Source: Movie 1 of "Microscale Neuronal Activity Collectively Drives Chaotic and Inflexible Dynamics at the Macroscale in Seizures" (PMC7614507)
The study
The authors use 2-photon calcium imaging of the whole brain, at single-neuron resolution, in larval zebrafish before and after adding the seizure-inducing drug pentylenetetrazole (PTZ, a GABA-A antagonist), and ask how activity spreads between neurons in each condition.

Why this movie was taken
It is the no-drug recording, made before PTZ (5 mM, then 20 mM) was added. The larva is 6 days old, Tg(elavl3:H2B-GCaMP6s) in a roy;nacre background lacking melanophores, awake, held in agarose dorsal side up. Neurons carry a calcium sensor in their nuclei (brighter when calcium rises), shown in greyscale. It is one panel showing a single plane out of 10 imaged 15 µm apart. Acquisition was 2.73 frames per second (about 0.37 s apart), played at 2x speed; the file appears to repeat frames (801 frames). Pixels are about 1.05 x 1.03 µm, so the field is roughly 0.54 mm wide if uncropped. There is no printed clock, scale bar or anatomical label.

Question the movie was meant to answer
Without any drug, what does calcium activity look like across this plane over time, and where does it occur?

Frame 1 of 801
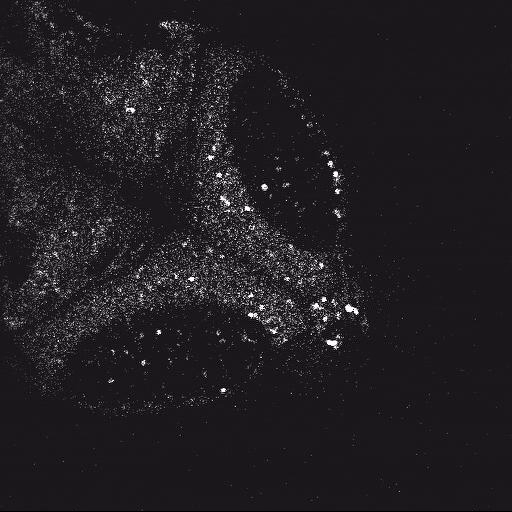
This plane cuts horizontally through the larval midbrain and neighbouring regions. The two dark ovals are probably the tectal neuropils, where retinal axons contact tectal dendrites; they look empty because H2B holds the sensor in nuclei. Packed periventricular neurons border each one, and the two bands converge at the midline, probably toward the rostral end. The dimmer tissue between the diverging bands, past a dark gap that may be ventricle, is probably cerebellum and hindbrain.

When a neuron fires, calcium enters through voltage-gated channels and reaches the nucleus, where GCaMP6s brightens. In other work this nuclear signal rises and decays over seconds, so it blurs single spikes but identifies the active cell. GABAergic interneurons normally confine such firing to small groups; PTZ will later block GABA-A receptors, and this drug-free recording is the reference.

At present high signal is sparse. Most nuclei are dim, while isolated bright ones dot the periventricular layers, a few lie within the neuropil, and others line the outer edge of one tectum, possibly superficial interneurons. The densest bright group sits at the rostral tip, perhaps dorsal diencephalon such as habenula. One frame cannot separate recent firing from persistently high calcium or strong sensor expression; only change over time can.

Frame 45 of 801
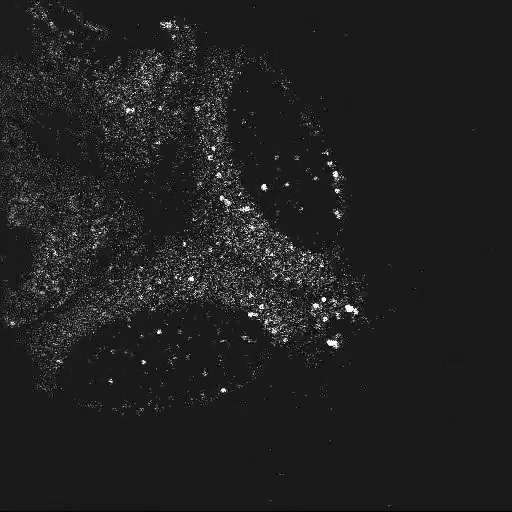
Firing is mostly local over these roughly 8 s (about 22 distinct frames). The clearest activity is a neuron at the caudal end of one tectum's periventricular band, facing the probable cerebellum. Its nucleus brightens within the first 2-3 s, about fivefold or more, and is still bright at the end. A neighbour some 10 µm away brightens about 1.5 s later and fades sooner, so the two may share input, but the cells around them do not follow. Intact GABAergic inhibition probably contributes to that, though weak excitatory drive could look the same.

Small groups may also fire early: several nuclei in the rostral layer of the opposite tectum rise at about 2 s, then several in the middle of the first tectum's layer at about 3 s, and both are quiet by about 5 s. These rises are modest and only tentatively real.

Most conspicuous nuclei in the rostral cluster, along the tectal edge and within the neuropil hardly change. They are more likely cells with strong sensor expression or sustained calcium than cells that had just fired a single burst.

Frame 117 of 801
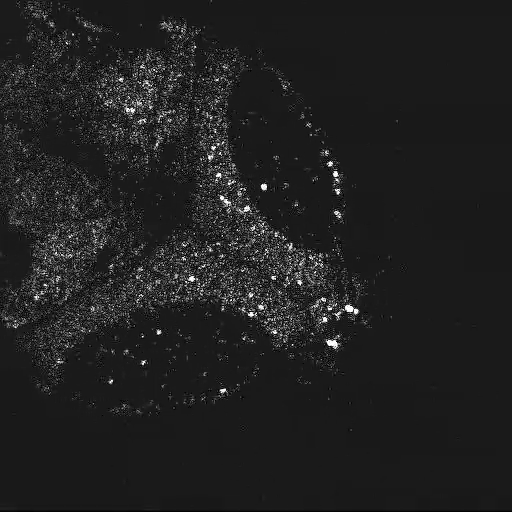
Activity keeps turning over during these roughly 13 s, mostly cell by cell, until the probable cerebellum begins to brighten as a group at the end. The caudal tectal neuron of the last note stays bright for about another 6-7 s and then declines over a similar time, so it has been active for well over 10 s. That outlasts what one short burst leaves in nuclear GCaMP6s, so it probably fired repeatedly before calcium was pumped out.

A few seconds in, a small group in the rostral layer of the opposite tectum rises weakly and briefly. About midway, a neuron near the midline, where the tectal bands converge, brightens and stays bright for at least 6 s. A second, slightly more rostral, brightens late, but it also flickers earlier, so there is no evidence that one drives the other.

In the last second, scattered nuclei brighten on both sides of the probable cerebellum and hindbrain, about 20 in all. The simultaneous rise on both sides points to a shared drive rather than independent firing, although it is still weak. Neither tectum shows a comparable burst.

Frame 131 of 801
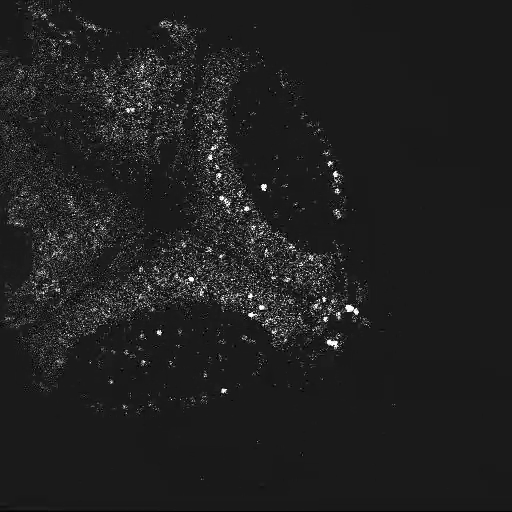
Activity is subsiding in two places over about 2.6 s (some 7 distinct frames). The bilateral cerebellar group peaks within the first half second and is back near baseline about 2 s later. Both sides rise and fall together, which supports a brief shared drive, and the decay is what nuclear GCaMP6s would leave after a short burst. A nucleus or two on each side stay bright longer, perhaps because they fired more.

Two recently active neurons near the midline, where the tectal bands converge, also fade toward the level of the surrounding layer. Nearby bright nuclei hold steady, so a loss of focus is unlikely. Firing has probably stopped or slowed, and the signal lags because nuclear calcium must clear and the sensor must release it. No neighbour visibly takes over, so these episodes end without recruiting a wider group in this plane.

The persistent nuclei in the neuropil, rostral cluster, outer tectal edge and cerebellum remain.

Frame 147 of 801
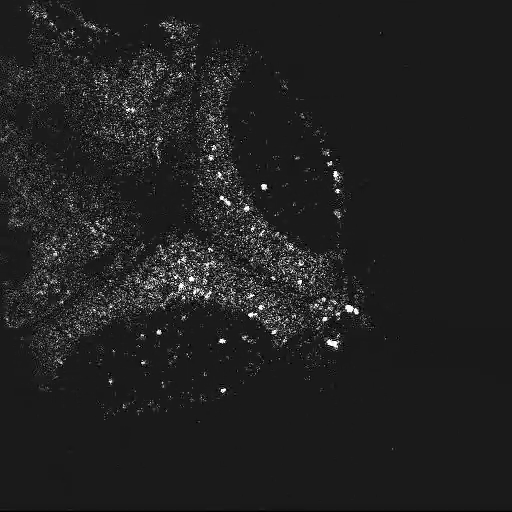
Local groups of tectal neurons become active together, first in one tectum and then in the other. About 1.5 s into this roughly 3 s interval, some ten nuclei in the rostral layer of the tectum with the bright outer edge rise modestly, along with a neuron in its neuropil, and begin to fade. About a second later several nuclei in the middle of the opposite tectum's periventricular layer brighten, and within about half a second more do so across the layer's depth. A neuron inside that neuropil lights up at the outset, possibly a superficial interneuron sharing the input.

Bright nuclei elsewhere hold steady, arguing against a shift in focus. Shared excitatory input or recurrent connections could explain each group; in other work, neighbouring tectal neurons fire as spontaneous assemblies that persist after the eyes are removed (PMC6021757). The two groups lie close to each other across the midline, so the second could follow from the first or both could follow staggered input; one sequence cannot decide. Activity is no longer purely cell by cell, yet most of both tecta stays quiet.

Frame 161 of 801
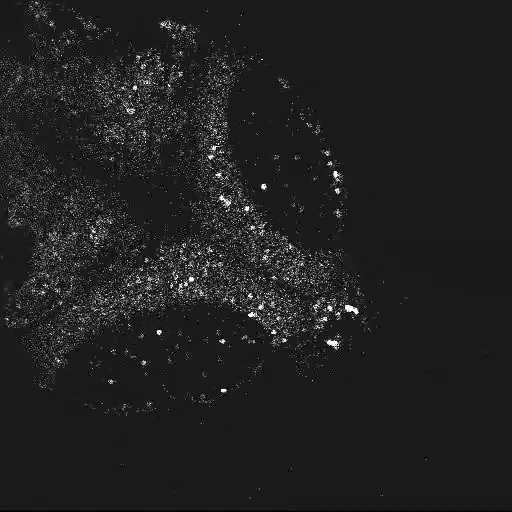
The middle tectal assembly peaks and then dies away without leaving its own side. For roughly the first second of this 2.6 s interval, it extends a short way caudally along the same periventricular layer, where several previously dim nuclei brighten as the original group stays active. Most then fade together over the following second or so. The neuropil neuron that lit up at the outset fades more slowly and still keeps most of its brightness, so it may have fired longer. One very bright nucleus in the middle of the layer stands out throughout, but it was equally bright before the assembly and so is not a leftover of it.

The caudal extension modestly favours local recruitment, although staggered input or unequal delays in the nuclear sensor could produce the same order. Feedback inhibition, adaptation or loss of drive could each have ended the firing; the movie cannot separate them. The opposite tectum's rostral rise, which came first, also subsides, and its persistent nuclei barely change. Late on, a single nucleus in the probable cerebellum brightens, with no visible link to the assembly.

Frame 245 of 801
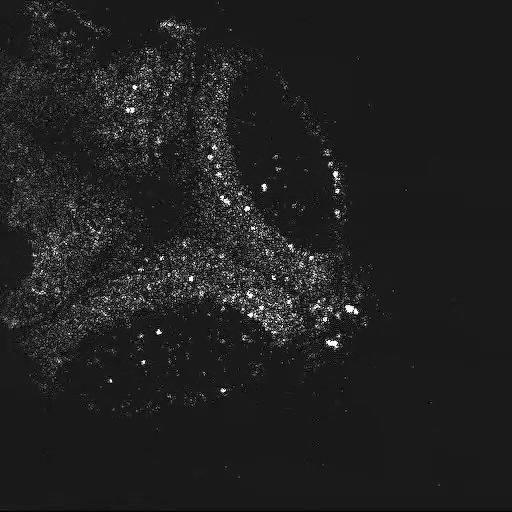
The tectal assembly has ended, and over these roughly 15 s tectal firing returns mainly to scattered neurons. Most nuclei that brightened together in the middle of the periventricular layer sink into the background within the first few seconds. One member toward the caudal side of the group instead climbs and stays bright for the rest of the interval, long after a single burst should have decayed, so it is probably firing repeatedly on its own. The brightest nucleus in that part of the layer also persists, but it already looked the same before the assembly, so it more likely reflects sustained calcium or strong sensor expression.

In the opposite tectum, a couple of neurons along the rostral neuropil border become distinct about midway and remain visible, while most cells around them stay dim. Late on, the rostral part of the layer that hosted the assembly brightens across several nuclei. This is probably a second local group becoming active, away from the earlier one, though it is only starting. Changing sites would suggest that separate tectal circuits take turns, with inhibition probably helping keep each one contained.

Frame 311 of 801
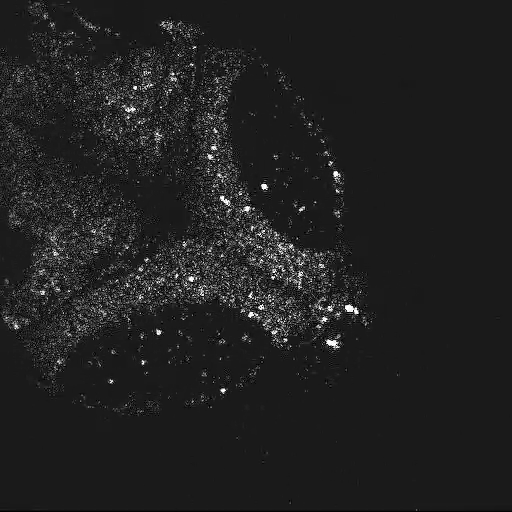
Population activity returns to the tectum twice in these roughly 12 s, each time in one local group. The rostral group that was brightening at the last note fades within about 4 s, then the same part of the layer brightens again midway, across much of its depth, before sinking back over the next few seconds. The two rises are similar in strength but share fewer than half of their cells, so this looks like overlapping subgroups of one neighbourhood taking turns rather than one fixed set reigniting.

At the end, the opposite tectum's rostral periventricular layer brightens across many nuclei. These include nearly all the cells that rose modestly there just before the first assembly, about 31 s earlier, and the same neuropil neuron joins them. That argues for a stable group linked by shared input or recurrent excitation. The first rostral group has faded by then, so the hemispheres are not firing in unison, though a delayed link between them cannot be excluded. Persistent nuclei elsewhere hold fairly steady, arguing against a whole-plane focus shift. Inhibition and adaptation could both help keep these episodes brief and confined.

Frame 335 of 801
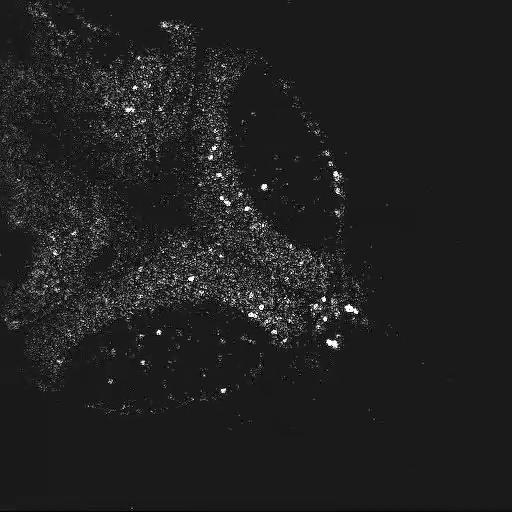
The assembly that had just formed in the rostral layer of the tectum with the bright outer edge runs its course and stops within these roughly 4.4 s. It peaks in the first second and then fades with a time constant of about 2 s, until that part of the layer is back to faint flicker. The neuropil neuron that lit up with it dims over the same period, supporting the idea that it shares their input, although it could also receive drive from them. The first assembly decayed at about the same rate, so calcium clearance and the slow sensor probably set much of this time course and the firing itself may have been briefer.

The other tectum is not silent. In the first second or so, about eight nuclei in the middle of its layer brighten weakly and then sink, and about half of the cells active there also took part in the first assembly. A single neuron in the hindbrain tissue bordering that tectum rises and falls with the burst too. So the event has weak partners across the midline, through shared input or a commissural route.

Farther caudally in the first layer, one previously faint neuron becomes distinct and outlasts the group; independent firing fits as well as late recruitment.

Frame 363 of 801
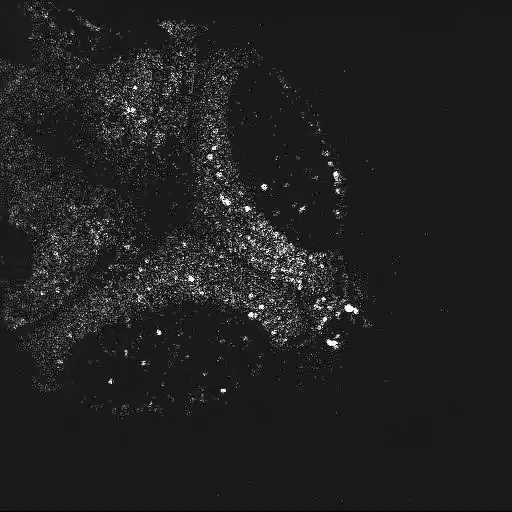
The assembly in the rostral layer of the tectum with the bright outer edge fires again, about 9 to 10 s after its previous appearance. For roughly the first 4 s of this 5 s interval, its cells stay near baseline. Then, within about a second, many nuclei brighten across the layer's depth from the neuropil border inward, too quickly at this sampling to show an order of recruitment.

Most cells of the previous burst take part, and so do all those of the weaker rise seen there just before the first assembly, making this the third appearance of one group. The same neuropil neuron becomes distinct with them each time, and a hindbrain neuron bordering the opposite tectum joins as it did in the last burst. These repeated pairings make a stable circuit likely, although which cells drive which remains unresolved. The gaps of about 31 and 9 to 10 s are too uneven for a rhythm; recurrent cells recovering from adaptation or inhibition, or intermittent shared input, would both fit.

The layer's caudal part and, this time, the opposite tectum stay quiet. Persistent nuclei barely change, making a focus shift unlikely.

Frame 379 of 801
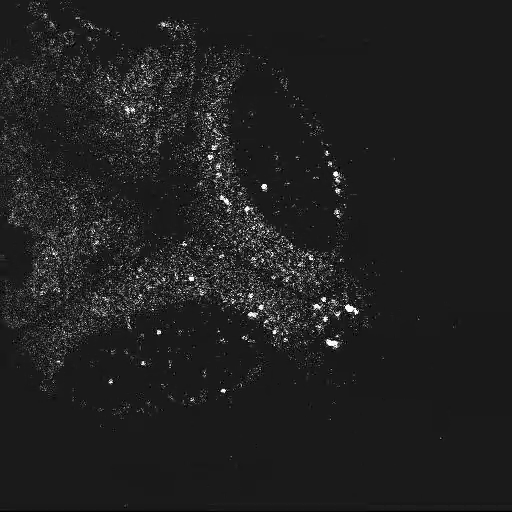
The re-ignited rostral assembly stops again without recruiting new territory. Its cells stay bright for about the first second of this roughly 3 s interval, then fade together across the layer's depth until only scattered nuclei stand out. The neighbouring neuropil neuron fades with them for a second time, while a persistent one nearby holds its brightness. So the pairing now covers both rise and fall in two episodes, which makes chance coincidence less likely but still does not show which cell drives which.

The two episodes end on similar timescales, as expected if brief firing is followed by calcium clearance and slow release from GCaMP6s. Adaptation, feedback inhibition or loss of input could each have stopped the firing. The caudal layer and opposite tectum show no matching burst. Late on, a few nuclei in the rostral cluster and along the outer tectal edge look more distinct, possibly separate firing, although a slight focus shift could contribute.

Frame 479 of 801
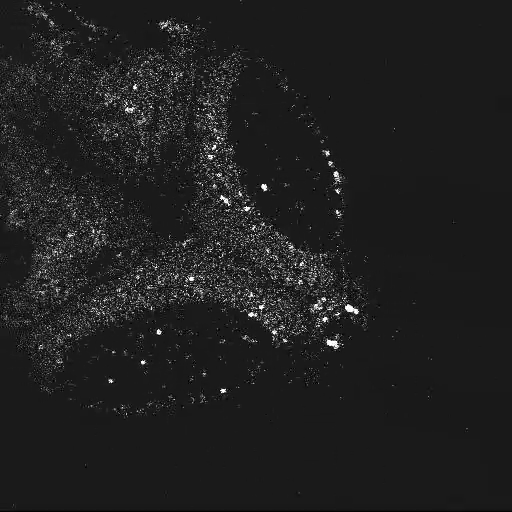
Sustained single-cell firing appears in the probable cerebellum, and near the end both sides of it brighten together. Over these roughly 18 s, a neuron beside the persistent bright pair brightens within the first second or two, stays distinct for about 15 s, then is lost by the end. Another a little farther away emerges later and flickers. Such long signals suggest repeated or prolonged firing rather than one burst smeared by the sensor.

About 15 s in, some 20 cerebellar and hindbrain nuclei on both sides rise within a second and fade within about 2 s. Half of them also took part in the bilateral rise seen about 64 s earlier, so this is probably a recurring bilateral group with a shared drive. It may be linked to attempted movement in this awake larva, but behaviour is not shown.

The tectum is comparatively quiet. A small group in the rostral layer opposite the bright outer edge rises for a second or two near the start, weaker than its earlier bursts. The other rostral group, which had recently fired twice, does not return, which weakens any idea of a regular rhythm.

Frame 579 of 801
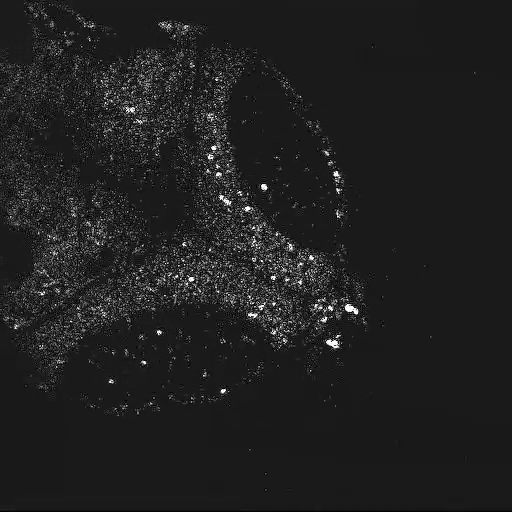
Local assemblies return in each tectum in turn during these roughly 18 s, separated by stretches of single-cell firing. About 5 s in, a small group in the rostral layer of the tectum opposite the bright outer edge rises for a second or two. Nearly all of its cells belong to the group that burst there about 42 s earlier, so small subgroups there can be reused.

About 13 s in, a dozen nuclei in the rostral layer of the tectum with the bright outer edge brighten together within about a second and fade over the next few. Roughly half took part in that layer's earlier bursts, the last some 34 s before, while others are new, so the assembly keeps a core but varies its members. Its neuropil neuron joins only weakly, if at all, so that pairing is not obligatory. The opposite tectum stays quiet during this burst.

In the middle of the same layer, one neuron brightens modestly by about 6 s and stays so to the end, probably through repeated firing. In the probable cerebellum, the neuron still active at the last note stays bright for about 14 s and then fades while the bright pair persists.

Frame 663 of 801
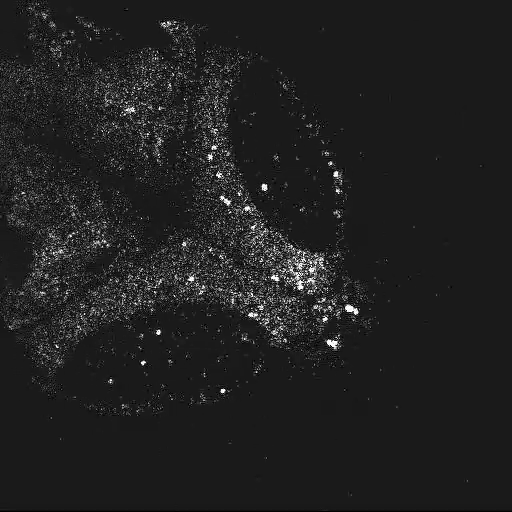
The rostral assembly in the tectum with the bright outer edge fires again, about 20 s after its last burst and in its strongest form yet. For most of these roughly 15 s, that part of the layer shows only scattered bright nuclei. In the final second, nuclei at its rostral end and then across its depth brighten together, with a weaker rise a short way caudally along the neuropil border. Many cells of the earlier bursts take part, but the focus lies at the rostral pole, so the membership has shifted. Its neuropil neuron is only beginning to rise.

Earlier, about 4 s in, the probable cerebellum fires as a bilateral group: some 30 nuclei, split almost evenly between the sides, rise within a second and fade over 2 to 3 s. Some of the same cells took part in the two earlier bilateral rises. Neither tectum joins, so cerebellar and tectal groups can ignite separately. A motor-related drive is only a guess.

The opposite tectum shows at most a few early rises. Drug-free activity can thus recruit many neighbours yet so far remains mainly local, probably helped by inhibition.

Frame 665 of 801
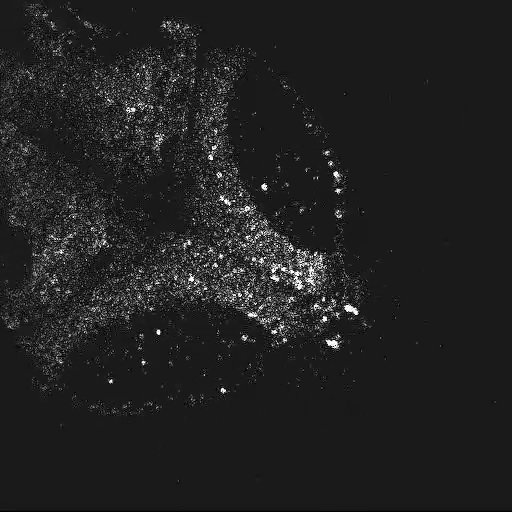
The rostral tectal burst is now spreading. In this single 0.37 s step, firing extends from the rostral pole along the layer of the tectum with the bright outer edge toward the midline, and more nuclei brighten in the opposite tectum. Scattered nuclei in the hindbrain and probable cerebellum also rise, and the neuropil neuron that paired with earlier bursts keeps climbing.

This is recruitment rather than a change of slice. Dozens of nuclei brighten while essentially none dim, tissue borders stay within about a micrometre, and persistent nuclei keep their places. The flickering outlines of the dark gaps are no larger than in any other step.

The spread passes to neighbouring cells, as recurrent excitation would predict, although graded common input or weaker cells crossing the sensor's threshold later could look similar. The tecta are connected by commissural neurons, but a characterised population is GABAergic (PMC6884480), so excitation of the far side would need another route, disinhibition or shared input. Unlike the recent single-sided bursts, this one is becoming bilateral even with inhibition intact.

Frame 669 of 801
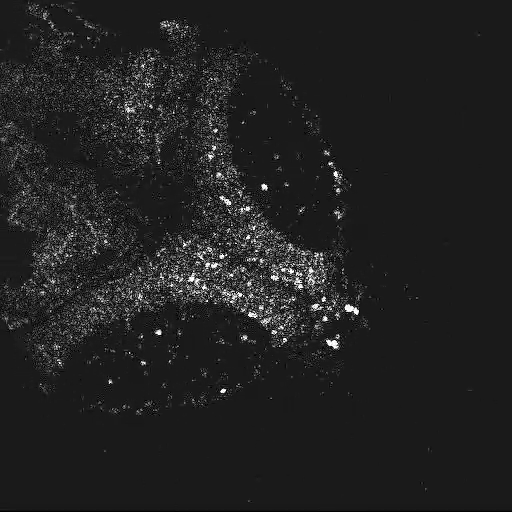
The burst crosses the midline and fills both medial tectal layers. Over these 0.7 s or so, the rostral group in the tectum with the bright outer edge reaches its peak and starts to fall, while the rostral and middle layers of the opposite tectum climb steeply. Typical nuclei reach half of their rise first at the rostral pole, about 0.4 s later in the opposite rostral layer, and about 0.7 s later in its middle. Nuclei farther from the rostral pole thus tend to rise later, although the slow sensor and sparse sampling leave much scatter.

Many of the recruited opposite cells also fired in the first assembly, so a known group is being re-engaged rather than new cells coming into view, and borders and persistent nuclei stay put. A hindbrain group near the midline brightens at the same time, and the neuropil neuron of the starting side is now clearly up, as in its earlier bursts. The bright cerebellar pair dims by about a fifth, perhaps through reduced firing.

The order fits activity passing from one tectum to the other, but a common drive reaching them in sequence is not excluded.

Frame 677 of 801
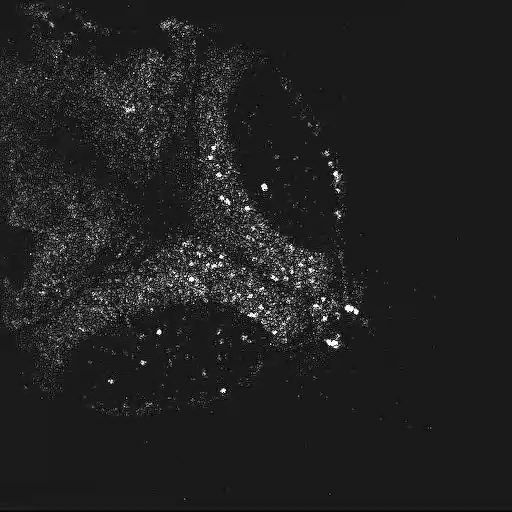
The side that fired first quiets first. Over these roughly 1.5 s, the rostral group in the tectum with the bright outer edge loses about half of its signal and is down to scattered nuclei, while the middle layer of the opposite tectum holds near its peak before starting to fall. The lag between the tecta at onset therefore survives into the decline, as expected if the far side began firing later or went on longer.

The fall is gradual across several sampled moments, which fits calcium clearance and slow release from GCaMP6s. The hindbrain nuclei that rose with the burst are already sinking, and the dimmed cerebellar pair starts to recover.

No new region is recruited: the caudal parts of both tecta stay near baseline even at this most extensive moment. Adaptation, feedback inhibition or loss of drive could each have stopped the advance, and the movie does not separate them. Strong nuclei in the rostral cluster, neuropil and outer tectal edge persist unchanged.

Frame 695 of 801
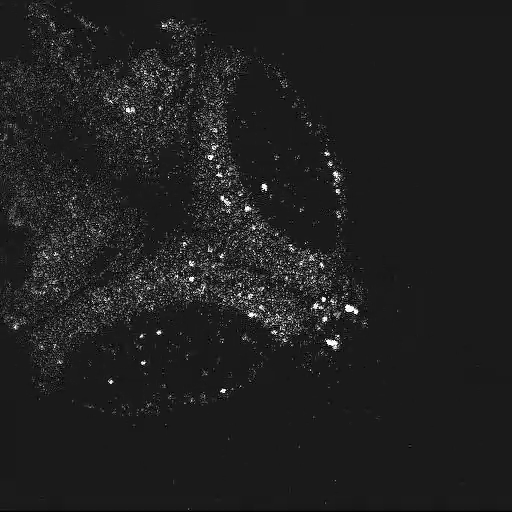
The bilateral tectal burst dies away on both sides, leaving mainly the persistent cells. Over these roughly 3.3 s, the rostral layer of the tectum with the bright outer edge returns close to baseline, and the middle layer of the opposite tectum, which had stayed high longer, follows it down. Both sides decay with time constants of about 2 s, much like the earlier one-sided bursts, so calcium clearance and the slow sensor probably set the tail here too.

A few nuclei near the midline in the opposite tectum stay bright to the end and probably fired more strongly or longer than their neighbours. The caudal string of tectal nuclei and the strong neuropil nuclei hold.

This is the most extensive event so far: dozens of nuclei in both tecta, with some in the hindbrain, within about 2 s. It might accompany an attempted swim, since some spontaneous tectal assemblies precede tail movements in other work (PMC6021757), but no behaviour is recorded. Even so, it stays limited to part of the plane and ends by itself, so without drug crossing the midline does not lead to runaway activity.

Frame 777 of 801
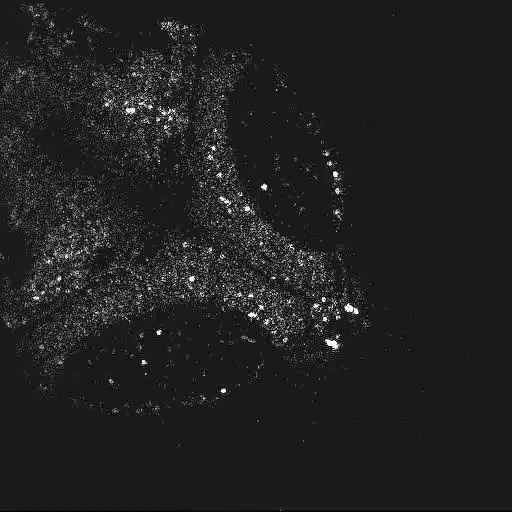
Another tectal burst occurs, and later the probable cerebellum fires as a bilateral group. From about 6 s into these roughly 15 s, scattered nuclei in the rostral layers of both tecta rise. At about 8 s the middle of the layer in the tectum with the bright outer edge joins, reaching caudally to the persistent string, and all subside over the next 3 to 5 s. This comes about 14 s after that tectum's last burst, but few of the same cells take part, so it is a more caudal, partly separate assembly rather than a repeat. The opposite middle layer stays quiet.

In the last second or so, more than 40 nuclei in the probable cerebellum and hindbrain brighten almost equally on both sides, including the cells around the persistent pair. Many fired in the three earlier bilateral rises, and borders hold still, so this is a recurring bilateral group, now at its strongest. In other work, cerebellar activity accompanies spontaneous fictive swimming (PMC4841782), so a motor link is plausible but unseen. The tectal burst had already faded, so transfer between them cannot be claimed.

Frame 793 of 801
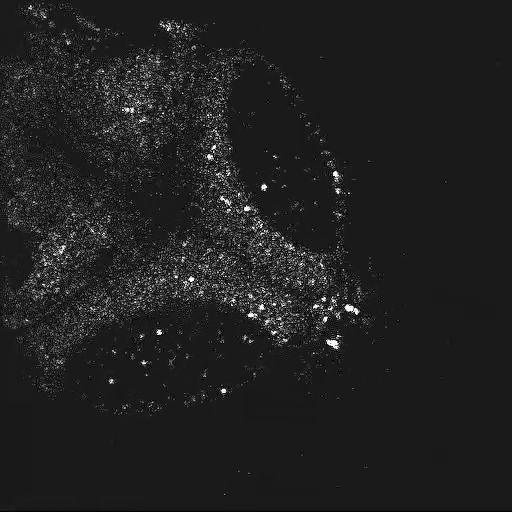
The bilateral cerebellar burst is ending, about 3 s after it was last noted. It stays bright for the first second or so, and then both sides fade together with a time constant of about 2 s, leaving little more than the persistent pair on one side. That is the same pace as the tectal bursts, so calcium clearance and slow release from GCaMP6s explain it. The pair rises slightly with the burst and then drops back below its starting level, so these cells probably join the group while keeping a high baseline.

Across the midline most nuclei sink as well, but a few stay bright, including one that has been the strongest responder there in several bilateral rises, and two more toward the midline. These cells probably continue firing after the group has stopped.

The tectal string and strong neuropil nuclei hold, and slight brightening along the layers stays within flicker. The cerebellar burst therefore subsides without visibly igniting a tectal assembly, again showing brief, contained recruitment without PTZ.

